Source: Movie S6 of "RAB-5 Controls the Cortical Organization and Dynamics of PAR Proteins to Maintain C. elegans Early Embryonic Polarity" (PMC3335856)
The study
The authors deplete endocytic regulators, including the small GTPase RAB-5 and dynamin (DYN-1), by RNAi in early C. elegans embryos, and test what they do in cell polarity, in the behaviour of PAR proteins at the cortex and in the actin cytoskeleton.

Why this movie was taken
It is the wild-type reference for cortical actin, to be compared with a matching movie of a rab-5(RNAi) embryo. The embryo expresses dMoe::GFP, the actin-binding domain of Drosophila Moesin fused to GFP, which reports F-actin. It is filmed by TIRF, which shows only fluorophores within about 200 nm of the coverslip, that is, the cell cortex. The stage is the polarity maintenance phase. Single panel, one channel in greyscale, one image per second, 301 frames (about 5 min if all are consecutive), played at 10 images per second. No clock or scale bar is visible in the frames supplied. Anterior is to the left in the paper's figures; this is not stated for the movie.

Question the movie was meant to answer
How is F-actin organised at the cortex of a wild-type embryo during polarity maintenance, and how does it change over time?

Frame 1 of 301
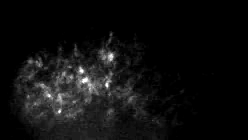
The one-cell C. elegans embryo carries a thin actomyosin cortex beneath its plasma membrane, and polarity is laid out on that layer. Earlier, during establishment, cortical flow driven by the myosin NMY-2 carries PAR-3, PAR-6 and PKC-3 toward the anterior, while PAR-1 and PAR-2 occupy the posterior. In the maintenance phase filmed here, the two PAR groups hold their boundary by mutual exclusion, with CDC-42 needed to keep F-actin anterior (PMC2323969). Endocytic regulators such as RAB-5 and dynamin may feed into this cortex, so this wild-type embryo sets the baseline for rab-5 depletion.

At the start the cortex is already asymmetric. Moesin-bound F-actin forms a dense fibrous meshwork over one half, probably the anterior, and thins to faint, sparse fibres over the other; uneven contact with the coverslip could exaggerate this difference in TIRF. The meshwork holds short filaments or bundles and a handful of compact, very bright foci, some sitting on or at the ends of bundles. The foci may be sites of concentrated assembly, such as Arp2/3-branched actin or endocytic patches, or places where myosin has gathered filaments. Some structures could instead be filopodia, which are enriched at the anterior of the zygote and are pressed against its surface by the eggshell (PMC6679585). One still cannot separate these; their lifetimes and movements over the coming seconds should help.

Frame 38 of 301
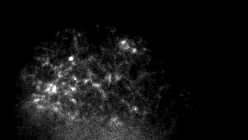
The cortex keeps its asymmetry while rebuilding the actin within it: over about 37 s, F-actin stays enriched in the same, probably anterior, half, but few of the original bright foci survive. The two foci in mid-meshwork fade into a branching strand within roughly 12 s. A new focus condenses in the same region at about 25 s, then loosens into short bundles. Near the upper flank, a bright cluster opens into filaments and a compact pair later gathers close by, while the strongest patch, near the presumed anterior end, gains actin, loosens into short strands and stays in place.

This condense-and-disperse behaviour suggests local cycles of assembly, myosin-driven gathering and disassembly. Assuming an embryo about 50 µm long, the larger foci span 1–2 µm, rather big for single endocytic patches, though clusters remain possible. From about 5 to 36 s the whole mesh, cap and sparse posterior alike, moves about 2 µm posteriorly, and the margins of the contact area move the same way. The embryo itself therefore probably shifted or rolled, since cortical flow would slide the mesh inside a fixed outline. The growing haze along the lower flank probably reflects changing coverslip contact, not new F-actin.

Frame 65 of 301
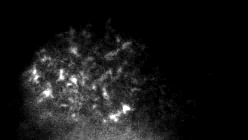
The anterior cortex is gathering part of its F-actin into coarser structures while the finer mesh between them thins. The clearest case lies at the posterior edge of the meshwork near the lower flank: a long, thin curved fibre at 47–51 s gives way to a branched clump at 56 s, then to two very bright foci joined by a bridge. Moesin-bound actin thus concentrates within about 15 s, probably as NMY-2 draws filaments together, although local assembly could contribute and myosin is not labelled. The upper-flank cluster does the reverse, giving way to a long bundle by 61 s that is dimming and breaking by 65 s.

Lifetimes differ too. Mid-anterior foci merge into a branched aggregate by 51 s and disperse within 5–10 s, yet the strongest anterior patch persists throughout, tightening and trailing a bundle. Such persistence makes a single endocytic event unlikely there. The mesh also slips slowly back anteriorly, by about 0.6 µm in the anterior half of the cap and about 1.3 µm in its posterior half, while the anterior contact margin stays put. This mild compaction could be residual anterior-directed cortical flow. The sparse posterior fibres dim, perhaps partly through reduced coverslip contact.

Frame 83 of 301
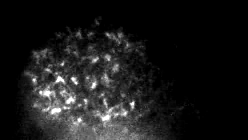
The anterior cortex now turns over its F-actin focus by focus, and new condensations appear where the mesh had been diffuse. The clearest case is the mesh near the lower anterior flank: diffuse at 71 s, it forms loose strands at 74 s, small foci at 77 s and several bright clumps by 83 s. New sites thus form where no strong focus stood seconds before, probably by local assembly plus myosin gathering of nearby filaments. The number of foci rises only slightly up to 82 s; the much larger jump at 83 s comes in a single step across the whole cap and reflects sharper focus rather than sudden assembly.

Older foci follow their own timing. Of the bridged pair, the posterior partner loosens by 71 s while the other persists and grows bundles, so the two are not one locked contractile unit. The strongest anterior patch slackens, recondenses at 74 s, then branches out. The remains of the upper-flank bundle shorten into two separate foci by 71 s. The asymmetry holds throughout, despite this turnover.

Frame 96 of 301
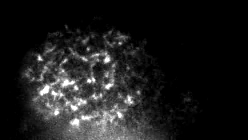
The anterior cortex now merges neighbouring foci into larger aggregates while F-actin-poor gaps open between them. In mid-anterior, one focus unfolds into an arched bundle by 85–87 s, beside a second focus that rounds up. The arch then shortens into a bead, closes on its neighbour by 92 s and fuses with it into one elongated aggregate by 96 s. This directed approach fits myosin pulling on filaments that link the two better than assembly in place, though NMY-2 is not labelled. Just below, another focus does the opposite, rounding up by 87 s and opening into a branched chain by 92 s.

Above the fused aggregate, bundles come to border darker openings from about 89 s, probably as filaments are drawn into strands or disassemble locally. The strongest anterior patch persists. Faint fibres appear in the posterior from 92 s, so at least part of that cortex lies within TIRF range; its sparse F-actin is unlikely to be wholly a contact effect.

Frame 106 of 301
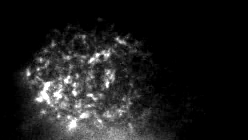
The anterior cortex dismantles many of its F-actin foci and rebuilds a few, strengthening one site at the anterior edge. The strongest patch there loosens into faint strands by 99 s, re-forms as a chain of beads by 104 s and becomes a broad aggregate by 106 s. The site thus recurs while its actin structure is remade, perhaps because local regulators such as RHO-1 or myosin outlast it; that is a guess. Changing contact could add to the final brightening.

Elsewhere, aggregation proves reversible. The fused mid-anterior aggregate splits into small foci by 103–104 s, and the bright posterior clump near the lower flank disperses over 101–104 s. A nearby pair of foci vanishes by 101 s, along with the strand leading to it. On the lower flank, a focus and bundle join by 98 s, then partly separate, so coming together need not mean lasting fusion. Near the posterior edge of the cap, by contrast, neighbouring foci draw into a bright vertical row across the embryo's axis by 103 s, so gathering continues there. The anterior–posterior asymmetry holds.

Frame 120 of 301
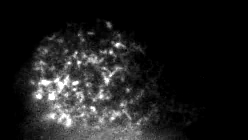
The anterior cortex splits its strongest F-actin aggregate into several units, showing that the site can hold multiple foci at once. The broad patch at the anterior edge puts out a branch by 108 s, contracts into lobes by 111 s, and by 113 s separates into a bar-like bundle and a round focus. A second focus condenses beside the round one by 115 s, and both last to 120 s, while the bar joins newly brightened actin on its posterior side.

Longer bundles are briefer. On the lower flank, the focus and bundle rejoin into one strand at 108–111 s, which loosens into a compact focus by 118 s. A curved strand linking mid-cortex foci is clearest at 113–114 s and broken by 116 s; by 120 s two arms converge on one focus, as filaments under local myosin pull might. Such bundles probably couple neighbouring foci transiently, through tension or crosslinking. The anterior half of the cap also begins to slide as a sheet toward the upper flank, by about 0.6 µm, so not every shift of position reflects local pulling. The asymmetry holds.

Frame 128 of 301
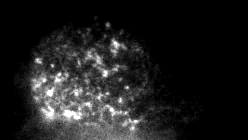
The anterior cortex shifts its strongest F-actin from the anterior-edge site to the lower flank, while individual foci there take separate paths. The bar-and-branch aggregate at the anterior edge breaks up by 123 s, opens into a ring-like arrangement at 125 s and is down to a few small foci by 128 s. Of the two round foci beside it, one fades by about 125 s and the other lasts. On the lower flank, a hooked bundle closes into a compact mass by 123 s, then extends posteriorly into a two-lobed aggregate, probably by joining or assembling actin along an adjacent strand.

In mid-cortex, a loose cluster condenses by 123 s and divides by 125 s, a cycle of only seconds. The two converging arms instead survive in altered form while their junction rounds up at 127 s, as myosin gathering would predict, so longer bundles are not always brief. New branched actin also appears at the upper flank and the posterior edge of the cap.

Meanwhile the whole mesh, sparse posterior included, slides about 0.5–0.9 µm toward the upper flank. Cortex rotating about the long axis, or the embryo rolling, would both do this. The cap's asymmetry holds.

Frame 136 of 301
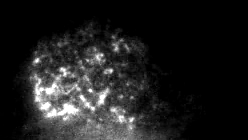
The anterior cortex now connects its F-actin foci through bundles, building a nearly continuous actin-rich margin while the mesh between the bundles thins. On the lower flank, two masses stay separate until about 133 s, then are bridged by 135 s. The anterior edge also regains a bright strand by 135–136 s without the flank losing actin. The shift I described was therefore not a simple transfer, and the edge again looks like a recurring assembly site.

In mid-anterior, a focus puts out a strand by 132–133 s toward a focus that has separated from its neighbour. Nearer the posterior edge of the cap, two short bundles appear at about 132 s and thicken into a V by 136 s. Crosslinking and myosin tension probably align the filaments, with local assembly adding material.

Links also break: the converging mid-cortex arms are lost by about 135 s, leaving their junction as an isolated focus, and the cluster above rounds up at 132 s, then loosens. The mesh as a whole slides another 0.6–0.7 µm toward the upper flank, carrying these structures with it. The asymmetry holds.

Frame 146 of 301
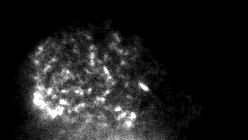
The cortex breaks up most of its linked F-actin margin while the anterior edge consolidates and a strong bundle appears just behind the cap, in the sparse posterior cortex. The mass on the lower flank loosens from about 139 s and fragments into small foci by 143–144 s, as the anterior-edge actin merges into one thick band; the continuous margin was therefore short-lived. The V also comes apart: its anterior arm joins an arched strand by 141–144 s that breaks into foci by 146 s, and its posterior arm shrinks.

The posterior bundle starts as a faint focus by 141 s, is already a bright short rod at 142–143 s and elongates by 146 s. No nearby mesh visibly feeds it, so myosin gathering is unlikely. It may be rapid formin-driven assembly or a preformed bundle moving into TIRF range. It may also be a filopodium lying flat: zygote filopodia carry the formin CYK-1 at their tips and travel over the surface beneath the eggshell (PMC6679585). A mid-cortex focus likewise opens into a straight strand by 143 s. Asymmetry persists, so low posterior F-actin does not preclude intense local bundles.

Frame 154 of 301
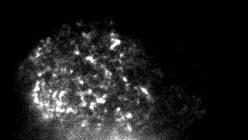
The anterior cortex disperses the thick F-actin band it had just consolidated into a mesh of separate foci and short arched bundles. The band is intact at 147 s, gapped by 149–151 s and down to a thin edge beside a row of strands by 154 s, so consolidation at this site is also temporary. The whole cap sharpens in one step between 147 and 148 s, so better focus accounts for some of the first thinning, but the later rearrangement continues beyond it. Behind the edge, short bundles join around an F-actin-poor opening, probably as myosin draws filaments to its rim or the mesh there disassembles.

Elsewhere F-actin condenses. A beaded mid-cortex strand shortens into a branched clump by 149–151 s, and upper-flank foci join into a hooked aggregate by 153–154 s, both consistent with gathering plus local assembly. The neighbouring straight strand instead loosens after 151 s.

The posterior rod lasts throughout, creeping posteriorly along its own axis behind a fainter, curved leading tail. Growth from one end fits formin-driven elongation or an advancing filopodium, though a bundle settling into TIRF range would look similar.

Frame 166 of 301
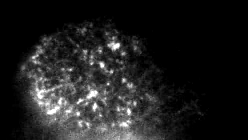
The cortex takes down its posterior actin bundle and builds long bundles within the anterior cap instead. The posterior rod stays bright to about 160 s, then shortens, fades by 164 s and is nearly lost by 166 s. Since it appeared, its brightest part has moved about 3 µm posteriorly along its own axis, near 0.2 µm/s, with the rear end following. That lifetime of roughly 25 s, with gain ahead and loss behind, fits growth at one end plus disassembly, or a filopodium travelling over the surface; leaving TIRF range could explain the end.

At the anterior edge, actin curves into a loop at 158–160 s, collapses into a compact mass by 162–164 s and sends a thin, straight strand posteriorly by 166 s. Formins could elongate such a strand, or tension could align existing filaments. In mid-cap, branched foci separate into short parallel bundles by 162 s, then join into one oblique aggregate, as crosslinking and myosin would predict.

The arched bundle breaks up by 158 s, but the upper-flank aggregate merely compacts. Asymmetry holds.

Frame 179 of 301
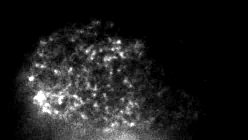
The anterior cortex dismantles its long bundles and turns increasingly to discrete, compact F-actin foci, with a strong one rebuilt at the anterior-edge site. About 14 small round foci are now present at a time, against about 8 near 140 s, while elongated structures become fewer. The sharper focus gained at 148 s cannot explain this, since the trend continues as sharpness declines again. In other zygotes, the fibrous cortical mesh becomes discrete anterior puncta around pronuclear meeting (PMC2323969); this may be the same transition, though no pronuclei are visible here.

The straight strand lasts to 168 s, bends toward a short bundle deeper in the cap by 170 s and is lost by 173 s. That bundle may have pulled it sideways, although a new filament path is also possible. The focus at its base rounds up by 173 s and enlarges to 179 s, outlasting the strand, while arched strands thicken beside it from 175 s, so local assembly probably adds to any gathering.

The oblique mid-cap aggregate breaks into small foci by 179 s, and the upper-flank aggregate loosens into rows of short bundles and foci. No strong posterior bundle replaces the lost rod, and the asymmetry holds.

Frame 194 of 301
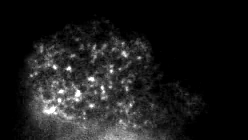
The anterior cortex breaks its anterior-edge concentration and adjoining strands into separate F-actin foci, several of which stay in place, so the punctate pattern extends through the cap. The large aggregate spreads along the edge by 184 s and fragments by 187 s. Its main site then dims, while actin nearer the lower flank gathers into one elongated aggregate by 194 s, so the recurring assembly zone is broader than a single spot. The arched strands beside it give way to compact foci by 184–187 s, probably as filaments are gathered and the connecting mesh disassembles.

Two mid-anterior foci keep their spacing and positions over the 15 s, although one almost fades at 183–185 s before brightening again at the same place. This suggests anchorage, balanced tension or a site that outlasts its actin. Others merge: three neighbouring foci become one aggregate by 194 s. In mid-cap, a strand at 187 s becomes a hook by 191 s and a bead by 192–194 s, again fitting myosin contraction plus turnover.

The upper-flank cluster disperses further. Faint posterior mesh becomes clearer from 184 s, possibly through better contact, but stays sparse, so the asymmetry holds.

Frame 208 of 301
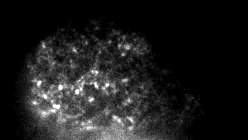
The anterior cortex strips foci from its upper part and links others into a long bundle along the border of that depleted region. The paired foci there loosen in place: one is faint by 199 s, the other is lost by 206 s. With no visible travel toward a neighbour, disassembly is likelier than gathering, though changing contact may add to the regional dimming. If these are the pair I called anchored, anchorage did not prevent turnover.

A mid-cap focus instead elongates into a rod at 199–201 s, then by 203 s joins an oblique strand leading to foci nearer the anterior edge. Tension could align existing mesh this quickly, with formins possibly adding filaments. By 208 s the strand frays beside a widening F-actin-poor opening, while the neighbouring aggregate, which had spread at 199 s, resolves into a compact focus.

The large anterior-edge aggregate lasts to 203 s, then opens into beaded strands and foci. New bundles form on the lower flank by 206–208 s. Throughout the interval the whole cap slides about 1 µm toward the upper flank, with the sparse posterior moving the same way but less, so the cortex is rotating about the long axis or the embryo is rolling again. The posterior stays sparse.

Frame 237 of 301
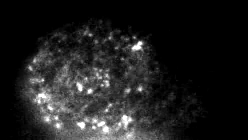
The anterior cortex now keeps two F-actin foci at opposite flanks while it remakes the rest, so lifetimes within one cap differ widely. The cap's slide toward the upper flank continues to about 218 s and then nearly stops. On the lower flank, a focus condenses by 213 s and stays near its site to 237 s, drifting slightly anteriorly. On the upper flank, near the cap's posterior edge, another appears by 218 s and enlarges into a lobed aggregate by 237 s. Such steady growth with little visible mesh drawn in suggests sustained local assembly, with myosin gathering perhaps contributing.

Other actin cycles faster. The long bundle is gone by 213 s; near its lower end, foci merge by 223 s, loosen by 227 s and recondense as a pair by 237 s. The anterior-edge aggregate fuses at 218 s, shrinks and is nearly gone by 232 s. New lower-flank foci are visible by 234–236 s. Those along the anterior edge brighten mostly in the single step from 236 to 237 s, when the cap sharpens, so much of that part of the recovery is probably better focus. The asymmetry holds.

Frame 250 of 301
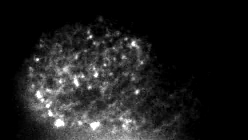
The anterior cortex concentrates its lower-flank F-actin into fewer, larger foci while the upper-flank aggregate declines. Toward the posterior of the cap, two neighbouring foci join into an elongated aggregate by 243 s, then round up and shift slightly anteriorly by 250 s, as myosin gathering would predict. A focus nearer the anterior edge enlarges by 246 s without visibly taking in a neighbour, so local assembly probably feeds it. The focus between these two shrinks almost in place from 243 s, making disassembly likelier than capture.

The lobed upper-flank aggregate loses actin from about 241 s and ends as a small focus with a faint curved strand; its sustained growth was therefore only one phase of turnover. In mid-anterior, a focus stretches into a short rod by 243 s without fusing with its dimming neighbour, while an F-actin-poor opening widens beside them. Finer mesh becomes clearer from 243 s, perhaps through better focus. The posterior shows thin oblique fibres but stays sparse.

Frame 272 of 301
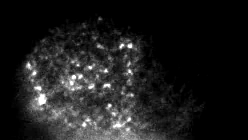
The anterior cortex dismantles its strongest lower-flank focus from within and lines up new F-actin foci along the posterior margin of the cap. The lower-flank focus stays compact to 257 s, puts out a branched extension by 261 s, opens into a lattice by 265 s and is faint mesh by 272 s. Spreading before loss suggests that crosslinking or myosin tension relaxes and filaments then disassemble. The anterior-edge aggregate, close by, instead enlarges by 261 s and compacts by 272 s, so the two sites are not in step; the strand-like mesh between them leaves some actin transfer possible. In mid-anterior, a cluster of small foci condenses by 265 s and stays separate.

At the cap margin, a focus extends into a beaded chain at 265–268 s, and by 272 s a broken row of foci runs across the embryo's axis, with a new pair near its upper end. Tension along the boundary could align them. An early furrow or contractile ring is another possibility, but no ingression is visible. The posterior stays sparse.

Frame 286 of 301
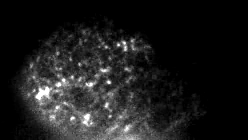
The anterior cortex builds its anterior-edge aggregate into the largest F-actin structure of this interval, while the aligned foci at the cap's posterior margin gradually come apart. The aggregate broadens by 277 s, puts out short arms in several directions by 279 s and draws into an oblique mass by 286 s. Foci farther up the edge dim by 279 s; some may be drawn in, but radiating arms also fit branched assembly at the site, with myosin contracting it later.

The margin row thins from about 276 s, yet a faint beaded strand still marks the boundary at 281–283 s, and only scattered foci remain by 286 s. An alignment lasting some 20 s without ingression fits brief tension along the boundary better than a furrow or contractile ring. Its upper pair joins into a bar by 279 s, then splits again by 286 s.

The mid-anterior cluster did not stay separate: it fuses into a hook by 274 s, opens and largely disperses by 284 s, as new foci line up toward the edge aggregate. Lower-flank foci meanwhile merge by 281 s, then loosen. Oblique fibres sharpen near the posterior lower flank, perhaps through contact; the asymmetry holds.

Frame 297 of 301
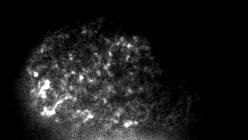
The anterior cortex builds a long, curved F-actin bundle on its lower flank while the anterior-edge aggregate persists. The bundle begins as a focus that becomes a short rod by 288 s and lengthens obliquely by 293 s. Separate foci at its base brighten by 295 s and fuse with it by 297 s, as its far end reaches a focus already present deeper in the cap. The last stretch fills in at roughly 1 µm/s, assuming a 50 µm embryo, along a path already faintly marked at 296 s. Crosslinking and tension linking existing foci would explain this, and formins could also elongate it; the movie cannot separate them.

The edge aggregate stretches along the margin and becomes lobed. The row of foci leading to it fades by 290–291 s without visibly reaching it, so disassembly is likelier than capture. The nearby lower-flank cluster likewise disperses by 290 s, then recondenses as a branched clump, and farther posteriorly a fibre-associated focus compacts by 290 s and lasts.

The whole mesh, sparse posterior included, again slides about 1 µm toward the upper flank, as in cortical rotation or rolling of the embryo. The asymmetry holds, with no furrow.

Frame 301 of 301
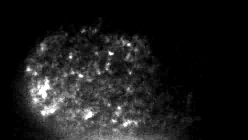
The anterior cortex takes apart its newest long bundle within about 2 s and leaves the F-actin at its base in place. The bundle loses its curved far end by 298 s and is only diffuse mesh, separated from the base, by 299 s. It frays where it lay rather than retracting, so loss of crosslinking and disassembly are likelier than contraction, and any link to the deeper focus was brief. By 300 s the base spreads into a broad oblique band along part of the old path, probably by new assembly or regrouping of the loosened filaments.

The edge aggregate persists as mesh and small foci brighten on its anterior side, while the lower-flank clump draws in its arm and compacts. Frames 300 and 301 are nearly identical.

The movie ends with the asymmetry intact and no furrow: this wild-type cortex holds an anterior cap of F-actin whose structures are remade over seconds to tens of seconds, and whose pattern has moved from fibrous mesh and bundles toward discrete foci. Myosin, formin, filopodial and endocytic contributions remain inferred, since only F-actin is labelled.

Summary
The one-cell embryo keeps an anterior cap of cortical F-actin while continually remaking the structures inside it. Moesin-bound actin stays dense over the presumed anterior and sparse over the posterior from 0 to 300 s, with no furrow. Within the cap, mesh condenses into foci, foci join through bundles, and both loosen again, mostly over seconds to tens of seconds. Two mid-anterior foci fuse by 96 s and split by 103–104 s; a linked margin forms near 135 s and breaks up by about 144 s; a posterior bundle appears at about 141 s and is nearly lost by 166 s; a long lower-flank bundle builds from 288 to 297 s, then frays within 2 s. Over the movie the pattern also changes: fibrous mesh and bundles give way, mainly between about 150 and 180 s, to more numerous compact foci. The cortex moves as a sheet as well. It shifts about 2 µm posteriorly with its contact outline to 36 s, slips slowly back to about 128 s, and slides toward the upper flank at about 112–136, 194–218 and 280–296 s. Local assembly, disassembly and perhaps myosin gathering would explain the turnover, but only F-actin is labelled.

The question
In this wild-type embryo, cortical F-actin forms an anterior cap of fine mesh, short bundles and bright foci, with a sparse posterior mesh. The overall asymmetry is lasting, although the cap's posterior edge lies about 2 µm farther back after about 170 s, perhaps partly through contact; individual structures are transient and largely out of step. Frames 1, 106, 154, 237 and 301 show the lasting asymmetry; frames 83–106 and 286–301 show the turnover; frames 65 and 140 against 194 and 258 show the move from bundles to foci. Small round foci rise from about 6–9 at a time before 148 s to about 12–14 after 166 s, and the difference holds at matched sharpness. The movie answers the descriptive question clearly for this embryo, but the question of mechanism only partly. Uneven contact may exaggerate the asymmetry, abrupt focus steps at 83, 148 and 237 s make foci look sharper, and the anterior side and scale are inferred. One embryo cannot show variation, and RAB-5's role needs the matching depletion movie.

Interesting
First, the change from mesh to discrete foci resembles the transition reported at pronuclear meeting, as maintenance begins (PMC2323969). I am fairly sure of the change here, less sure of its timing in the cell cycle. Film the pronuclei together with F-actin, and ask whether rab-5 depletion shifts the moment of transition.

Second, actin repeatedly returns to a broad zone at the anterior edge near the lower flank (frames 106, 154, 179, 301), and strong bundles can form quickly just behind the cap (141–166 s), where one moved about 3 µm along its own axis. A local regulator such as active RHO-1 might outlast each structure at the edge. The moving bundle could be formin-driven or a filopodium, since zygote filopodia carry CYK-1 at their tips (PMC6679585). Confidence in the recurrence is moderate, in either cause low. Co-image a RHO-1 activity sensor, tagged CYK-1 and a membrane marker.

Third, the cap slides sideways in three episodes at about 5 µm/min, while the edge of the contact area stays roughly fixed. Cortical rotation is known from dividing embryos, where compression strengthens it (PMC6803361), but rolling of the whole embryo would look the same. I am sure of the motion, not of its origin. Track yolk granules or an eggshell mark with the cortex, and vary the compression. Local fates of foci should be read against this motion: some approach and fuse (85–96 s), while others fade in place (194–206 s).

